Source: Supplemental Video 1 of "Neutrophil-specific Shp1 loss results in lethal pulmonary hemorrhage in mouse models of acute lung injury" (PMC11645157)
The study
The authors delete Shp1 (gene Ptpn6) in neutrophils of mice, using S100A8-Cre, and test what this does in models of acute lung injury: LPS given into the trachea, Pseudomonas aeruginosa infection and SARS-CoV-2 infection.

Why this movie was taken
It is part of the live imaging of neutrophils in the lung after LPS. Left panel: Ptpn6 fl/fl control; right panel: Ptpn6 fl/fl S100A8(Cre+), lacking Shp1 in neutrophils. Anaesthetised, ventilated mice are imaged by confocal microscopy through a thoracic window on the left lung. Red: neutrophils (intravenous anti-Ly6G PE antibody). Cyan: plasma albumin (intravenous Evans blue). The file's caption is bare; the colours and the time after LPS (48 h) are taken from the matching figure. The printed clock runs from about 6 s to about 9 min 38 s. Scale bar 50 µm.

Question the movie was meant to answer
How are neutrophils and the plasma label distributed in the lung after LPS, how do they behave over time, and do the two genotypes differ?

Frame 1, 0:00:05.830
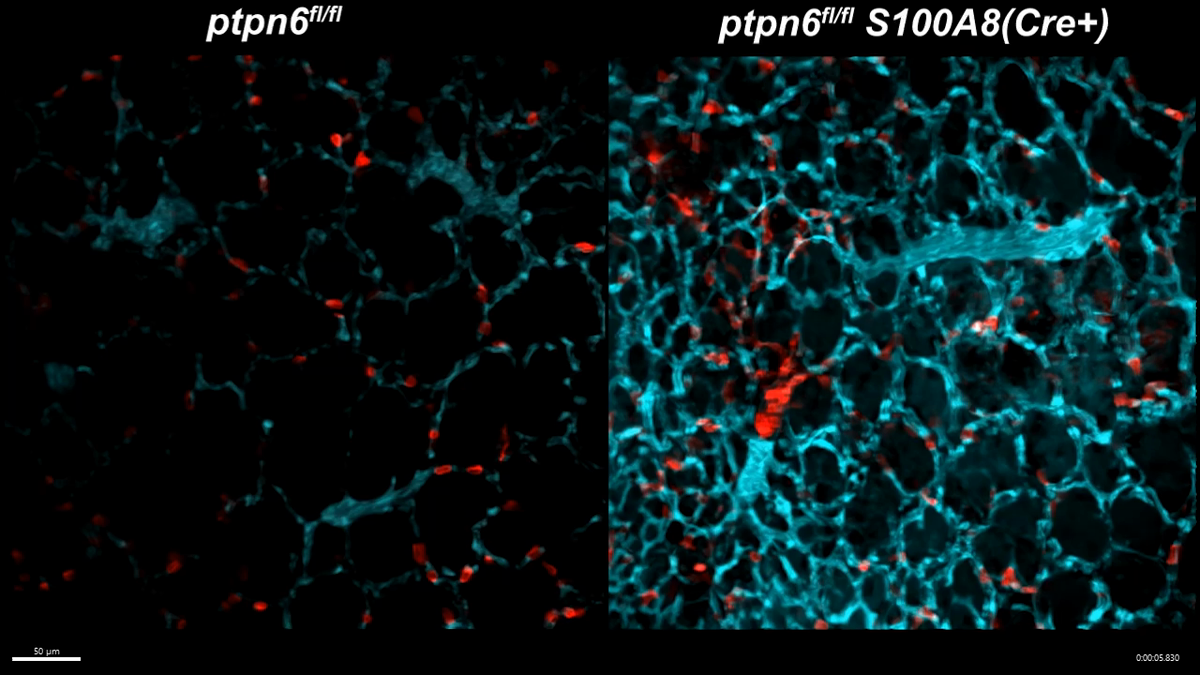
Alveoli, the dark air spaces, are separated by thin septa packed with capillaries, where blood exchanges gas across endothelium and epithelium. Those capillaries are often narrower than a neutrophil (about 7.5 µm against 9 to 15 µm [PMC12077900]), so neutrophils must deform to pass, and even healthy lungs hold a slow-moving pool of them. After LPS, activated neutrophils stiffen, adhere and accumulate, and can damage the barrier that keeps albumin in the blood. Shp1 is a tyrosine phosphatase that, in other work, restrains Src-family and Syk signalling downstream of adhesion and immune receptors; the experiment asks what happens when neutrophils lose that brake.

At 48 h after LPS, control neutrophils sit mostly singly along the septa, some elongated as if fitted to a capillary. The Shp1-deficient field holds roughly two and a half times as many Ly6G-positive profiles (about 100 against 40), and a dense Ly6G-positive mass fills what looks like a vessel segment, abutting its albumin-filled continuation. This suggests an intravascular aggregate, though one frame cannot show whether flow is blocked. Faint albumin haze in several mutant alveoli fits leak, but out-of-focus septa could contribute. Control air spaces look empty, but they sit at the display's zero and even control vessels are much dimmer, so a faint haze there could be hidden. The brighter mutant septa could reflect perfusion, leak, dye dose, depth or display. Streaks in the large vessel suggest moving blood.

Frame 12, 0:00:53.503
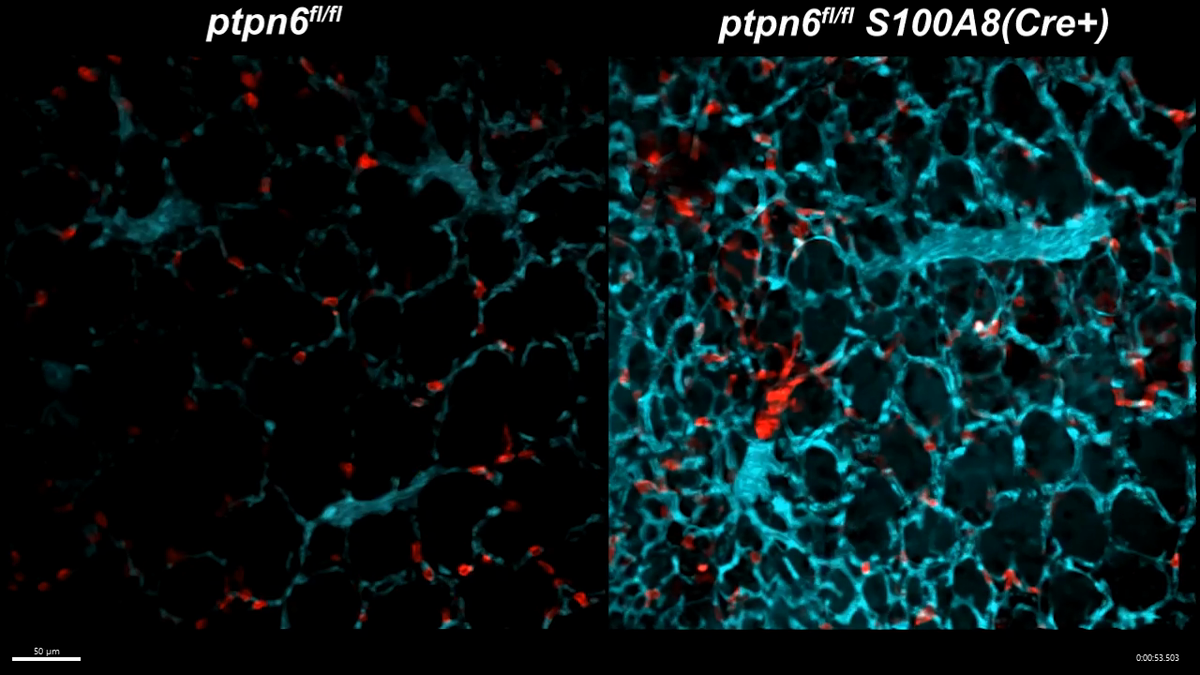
Control neutrophils are exchanging within the capillary bed while others hold their place. Of two neighbours beside a septum near a large vessel, one is gone within about 20 seconds and the other stays. A cell at the field's edge also disappears, and neutrophils appear in septal segments that were empty before. The alveolar outlines stay nearly in register, so cells are probably being released into flow and replaced, as expected of a slowly transiting pool, although exit from the focal plane could explain individual losses.

In the Shp1-deficient lung, the large intravascular mass and several septal clusters keep their positions, with only small changes in outline. The mass is therefore not a clump in passing. Sustained adhesion, perhaps from unchecked integrin signalling, or mechanical trapping could hold it. Shifting streaks in the nearby large vessel suggest that blood still moves there, so any obstruction is probably local. Alveolar albumin haze does not visibly build up, and 48 seconds is short for judging leak.

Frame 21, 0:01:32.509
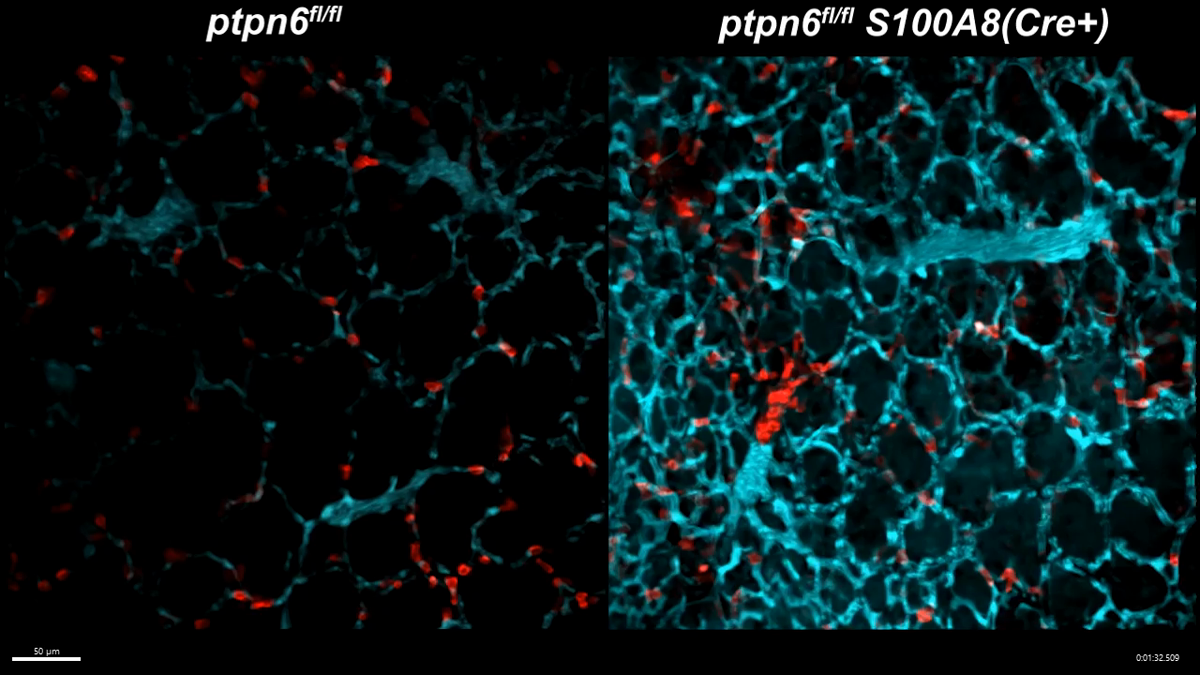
Control neutrophils keep trafficking through the capillary bed with stops of varying length. A neutrophil appears in the septum below the lower large vessel by about 1:10 and is still there at 1:32, while others now gather in nearby septa that held fewer cells. Beside the persistent cell near the upper vessel, the spot noted as vacated is occupied again, with a bright cell there from about 1:02 to 1:10, so it may be a recurrent stopping point, perhaps a narrow or adhesive segment. Without tracks, I cannot tell whether the same cell returned.

In the Shp1-deficient lung, the intravascular mass, the bent chain of neutrophils along one septum and several smaller clusters stay put for another 39 seconds. The mass becomes more lobed and its upper strand less continuous, so some cells may be shifting while the core holds, though a slight focus change could contribute. Its Ly6G-positive tip reaches about 4 µm further into the albumin-filled lumen than at 0:53, while the septa on either side barely move, a first hint that the cells are creeping along the vessel. Alveolar albumin haze still does not build up, so any leak must be older or slower than this interval.

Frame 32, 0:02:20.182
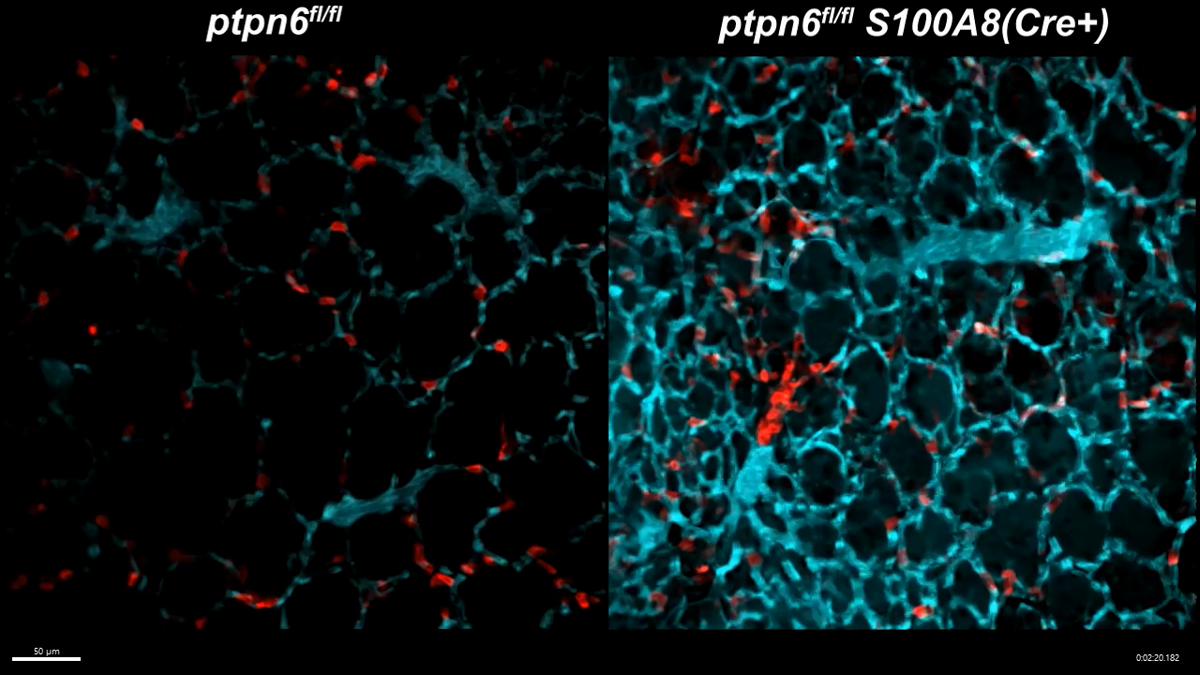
Neutrophils still circulate through both capillary beds, but in the Shp1-deficient lung this traffic passes around a retained aggregate. Control cells keep exchanging: by 2:20 an elongated neutrophil lies in a central septum that was empty at 1:32, and one near the field's edge has gone, while the cell beside the upper vessel stays.

In the mutant, a neutrophil appears at about 2:02 to 2:11 in a septum below and to one side of the mass and is still there at 2:20. Along the lower wall of the large vessel, a Ly6G-positive profile moves about 10 µm toward the tapering end between 2:15 and 2:20. Free blood would be far faster, so this fits a neutrophil rolling on endothelium. Shp1 loss therefore does not immobilise every cell; retention is probably local, where cells stick to the wall or one another.

The mass keeps its core and main branches, so the earlier hint that its upper strand was losing cells is not supported. Its position changes only by a slow creep toward the albumin-filled lumen, about 3 to 4 µm since the start. That lumen looks granular, whereas the large vessel is streaked. If the dark grains are unlabelled red cells, flow beside the mass may be slow, but this sampling cannot show stasis. Alveolar albumin shows no clear rise.

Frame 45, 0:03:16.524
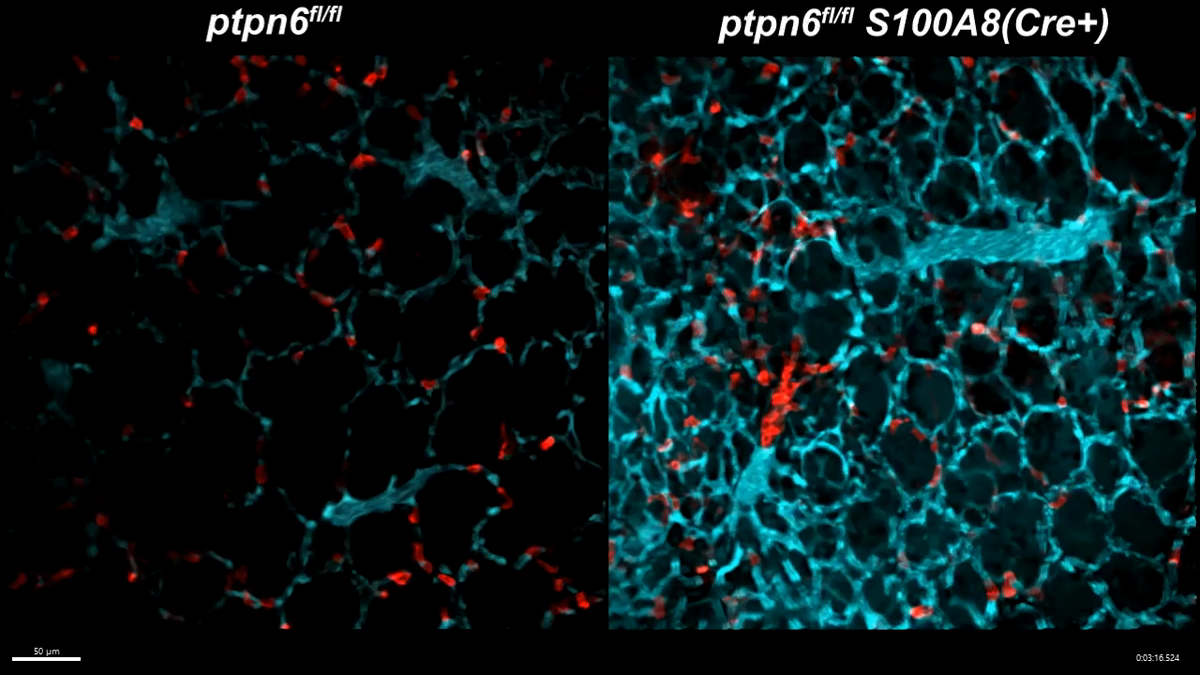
Neutrophils without Shp1 can still release from capillaries and roll in larger vessels, so the mutant lung contains both mobile and retained cells. The profile on the lower wall of the large vessel keeps moving toward the tapering end until about 2:37. If it is one cell, it covers about 80 µm in 22 seconds from 2:15, nearly 4 µm per second, a rolling speed. Two neighbours in the septa below and beside the mass, probably including the one that arrived just before 2:20, leave in turn: the first by about 2:37, the second by 2:59, after a stretched profile appears at its site at 2:50. That shape would fit a cell deforming to squeeze onward, though I cannot prove it is the same cell. Around the alveolus above, separate neutrophils become long, curved profiles following the septum, suggesting slow crawling or passive moulding inside a capillary.

The mass looks thinner and more lobed at 3:16, but its Ly6G-positive area is undiminished, so it is not losing cells. It is creeping: its lower lobe lies about 5 µm nearer the albumin-filled lumen than at the start, with the flanking septa almost still.

Control turnover continues, with a bright neutrophil lodging beside a septum near the lower vessel by 3:07. Exchange therefore occurs in both genotypes; the sustained large aggregate is what distinguishes the mutant field. Mutant alveolar haze begins to brighten slightly, too little to separate leak from focus.

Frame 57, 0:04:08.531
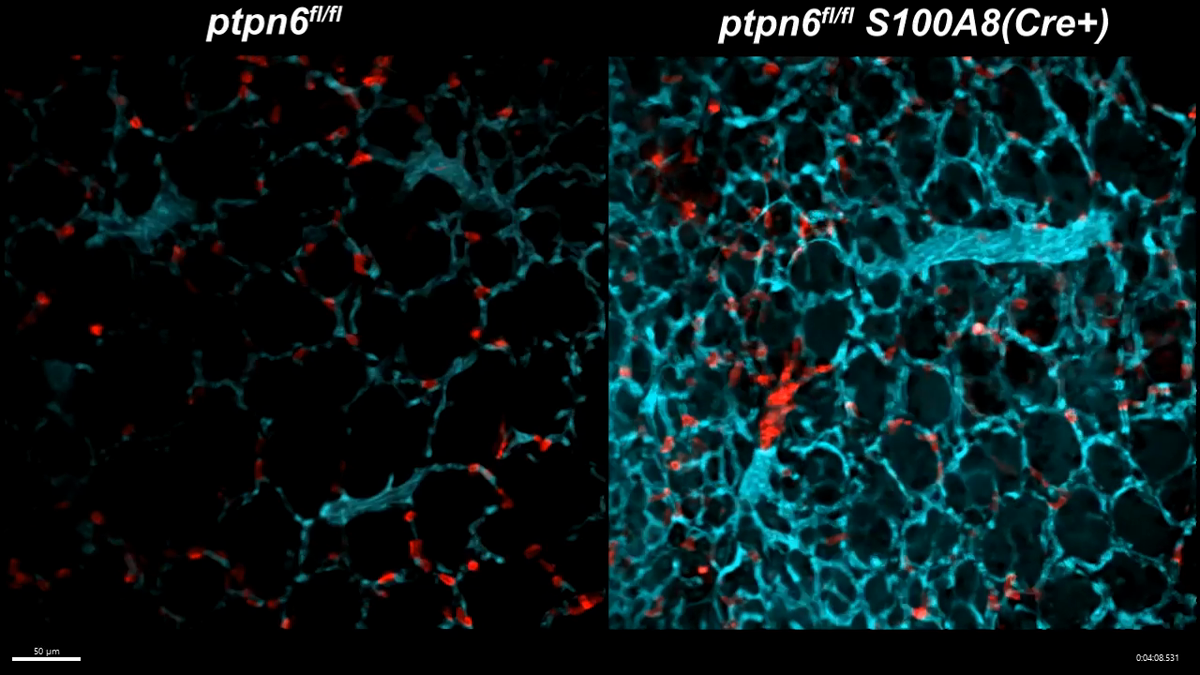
Circulating neutrophils continue to come and go in both lungs, while the Shp1-deficient aggregate has now persisted for more than four minutes. In the mutant, a pale profile appears at about 3:59 in the septa below and beside the mass, and a distinct neutrophil lies a short way off by 4:08. This may be one cell stepping through the capillaries or two separate cells. The local bed therefore still admits neutrophils after the two earlier departures.

The mass looks thick and continuous again, and its area has not changed, so its thinning at 3:16 was probably focus rather than cell loss. Its leading edge has slid further along the lumen, about 10 µm since the start. The curved neutrophils lining the alveolus beyond it barely advance, which favours retention or very slow crawling over simple transit.

In the control, neutrophils rearrange in the central septa, and a rounded one occupies a previously empty site near the lower vessel, while the cell beside the upper vessel stays, now for more than four minutes. Long arrest is therefore not peculiar to the mutant.

Mutant alveolar haze is now about 40% brighter than at the start, while the large vessel's albumin is only some 15% brighter. The rise is shared by most alveoli. It fits slow leak, but septa also look thicker, so tissue just outside the focal plane could account for part of it.

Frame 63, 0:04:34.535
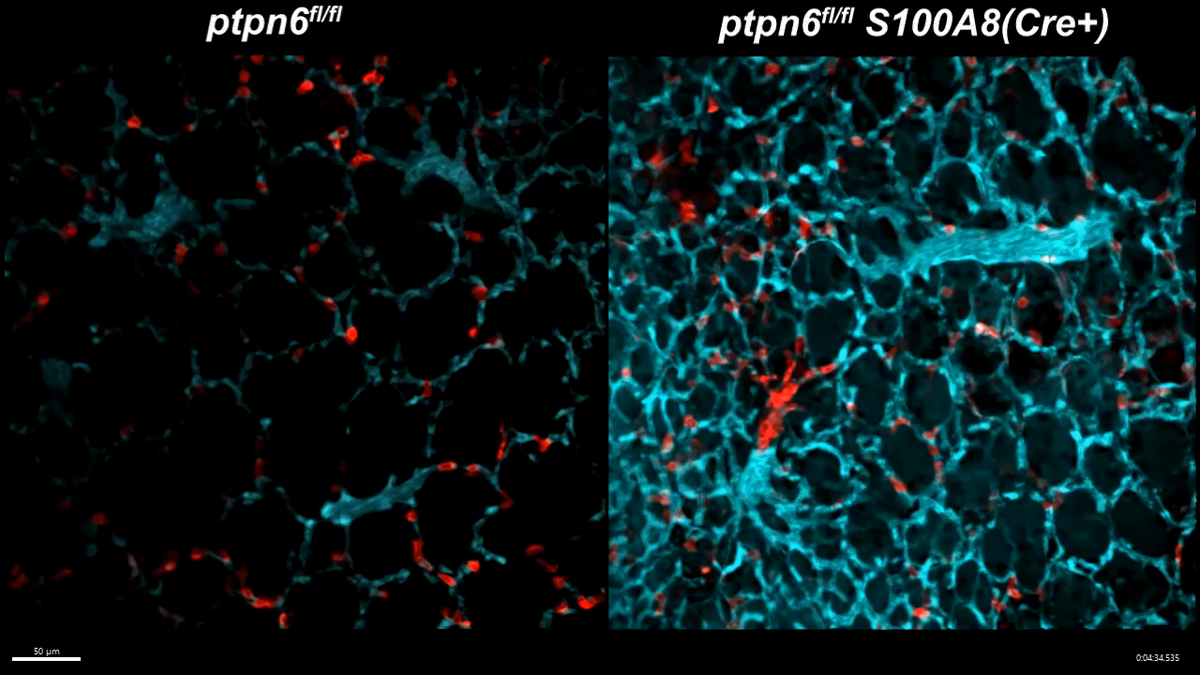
Neutrophils keep moving through both capillary beds in jumps and stops. In the control, a cell enters a central septum as a pale, stretched profile at about 4:26, then becomes compact and bright at nearly the same site by 4:30. This fits a neutrophil arriving during a scan and then lodging. A cell higher in that septal network and an isolated one toward the field's edge are gone by 4:34.

Shp1-deficient neutrophils do the same. One leaves a septal junction by about 4:21, and another lodges at about 4:26 to 4:30, opposite the curved cells still lining their alveolus. Profiles also appear on both walls of the large vessel from 4:30. The one on the lower wall moves about 12 µm toward the tapering end by 4:34, which fits a neutrophil rolling on endothelium, while the one on the upper wall holds still, as if tethered.

The mass again looks thinner and more lobed, but its area is undiminished and its leading edge keeps its new position, so this still favours focus over cell loss. Mutant alveolar haze stays above its starting level, with little further change over these seconds.

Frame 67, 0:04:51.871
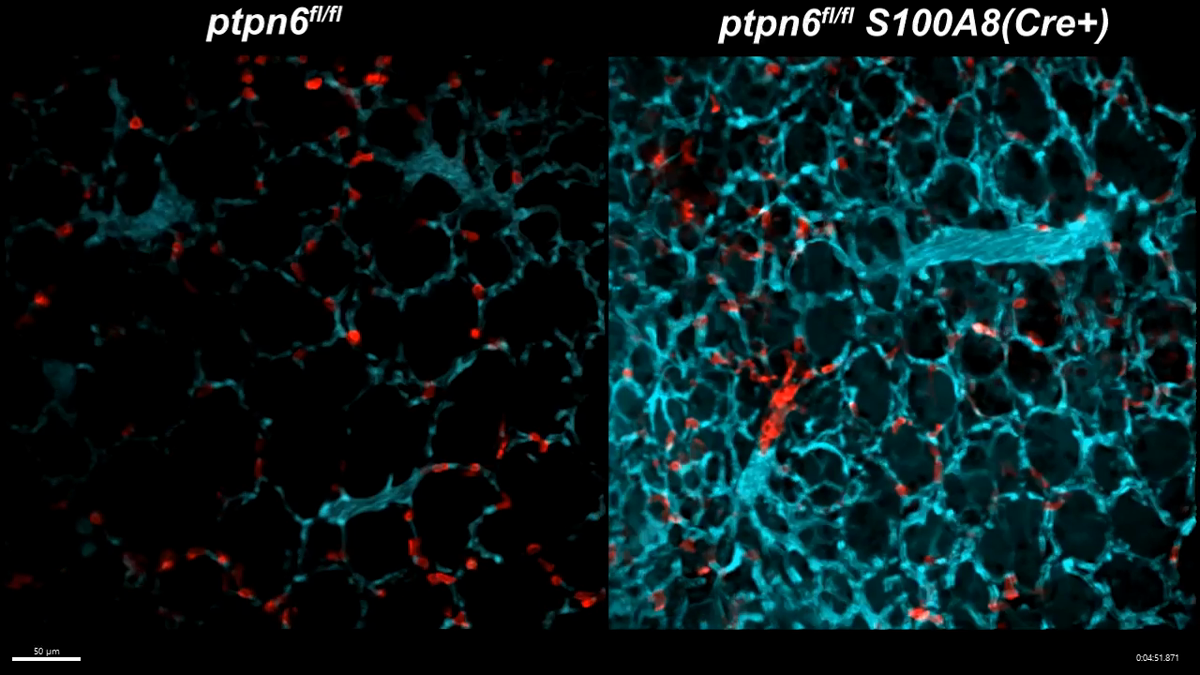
Shp1-deficient neutrophils show rolling, brief tethering and sustained contact with vessels over these 17 seconds. The profile on the large vessel's lower wall continues toward the tapering end, about 32 µm in the 17 seconds since 4:30, or nearly 2 µm per second, and is gone by 4:51. Steady motion in one direction along the wall fits one rolling cell better than unrelated arrivals. The profile on the upper wall stays at one spot until about 4:47 and is gone by 4:51, a tether lasting under half a minute. In a septum farther from that vessel, a faint cell becomes a clear, elongated neutrophil by 4:43 and remains at 4:51, next to a junction where another neutrophil stays fixed. The bent chain also holds.

A ring-like Ly6G profile remains within an alveolar outline. It could be an emigrated neutrophil or one in a capillary seen face-on, which a single plane cannot resolve.

Control neutrophils keep exchanging, with one lodging below the upper vessel by about 4:47.

The mutant mass keeps its core, but its side branch along the neighbouring septum is breaking into separate cells with albumin between them. Cells may be leaving that capillary one at a time. Mutant alveolar haze changes little here.

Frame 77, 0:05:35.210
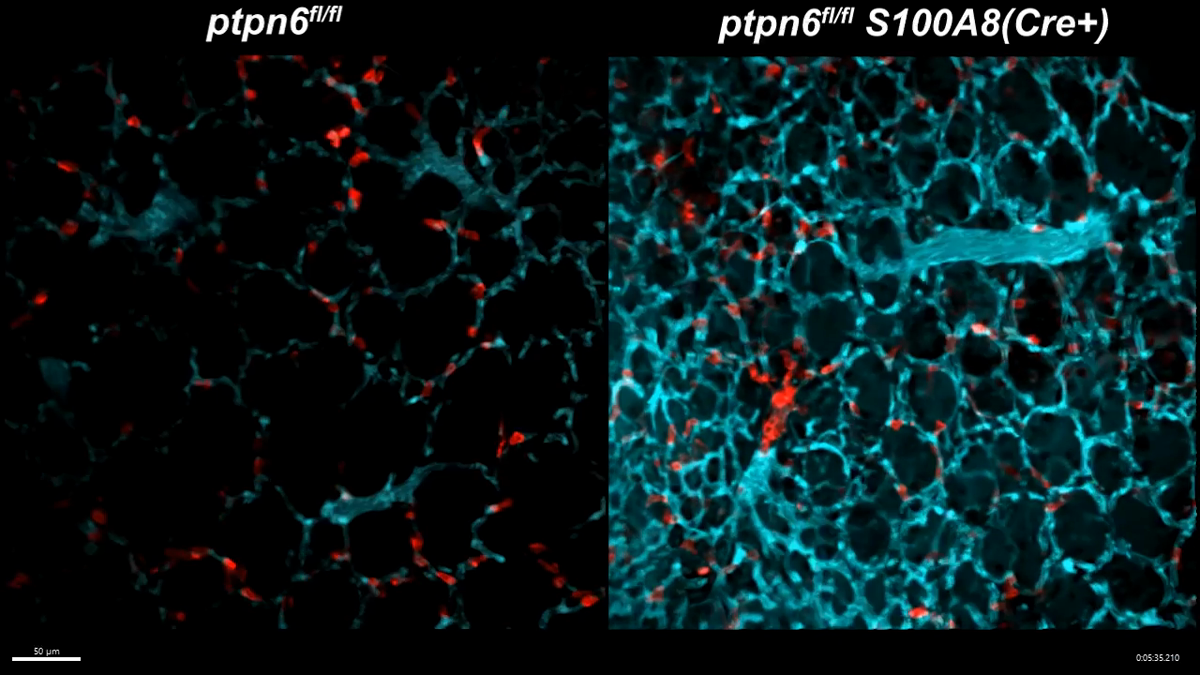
Control neutrophils can also bunch together, but so far only as small groups of a few cells. By about 5:00, cells beside a septum toward the field's edge form a compact cluster, which is still there at 5:35, and another group occupies a septum near the upper vessel by 5:35. Neutrophils that lined the branch of the lower vessel at 4:51 are meanwhile gone. Clustering therefore does not by itself separate the genotypes; size and persistence do, in these two fields. These control groups may be cells queuing at narrow segments or adhering to each other. Control Ly6G-positive profiles are now about half again as many as at the start, but mostly on the dimmer side of the field, so a shift of focus may reveal cells that were already there.

In the Shp1-deficient lung, a neutrophil appears from about 5:26 on the wall of the albumin-filled lumen beside the mass, its dark body ringed with Ly6G. A single cell can thus sit there without being swept away, so flow at that wall is gentle or its adhesion strong. The mass has pushed about 12 µm along this lumen since the start, a creep too slow for flow and suited to crawling or pressure from behind. Its side branch is now separate cells.

Elsewhere retention is not absolute: a pale, stretched neutrophil in an alveolar septum is no longer evident at 5:35. Mutant alveolar haze has brightened a little further.

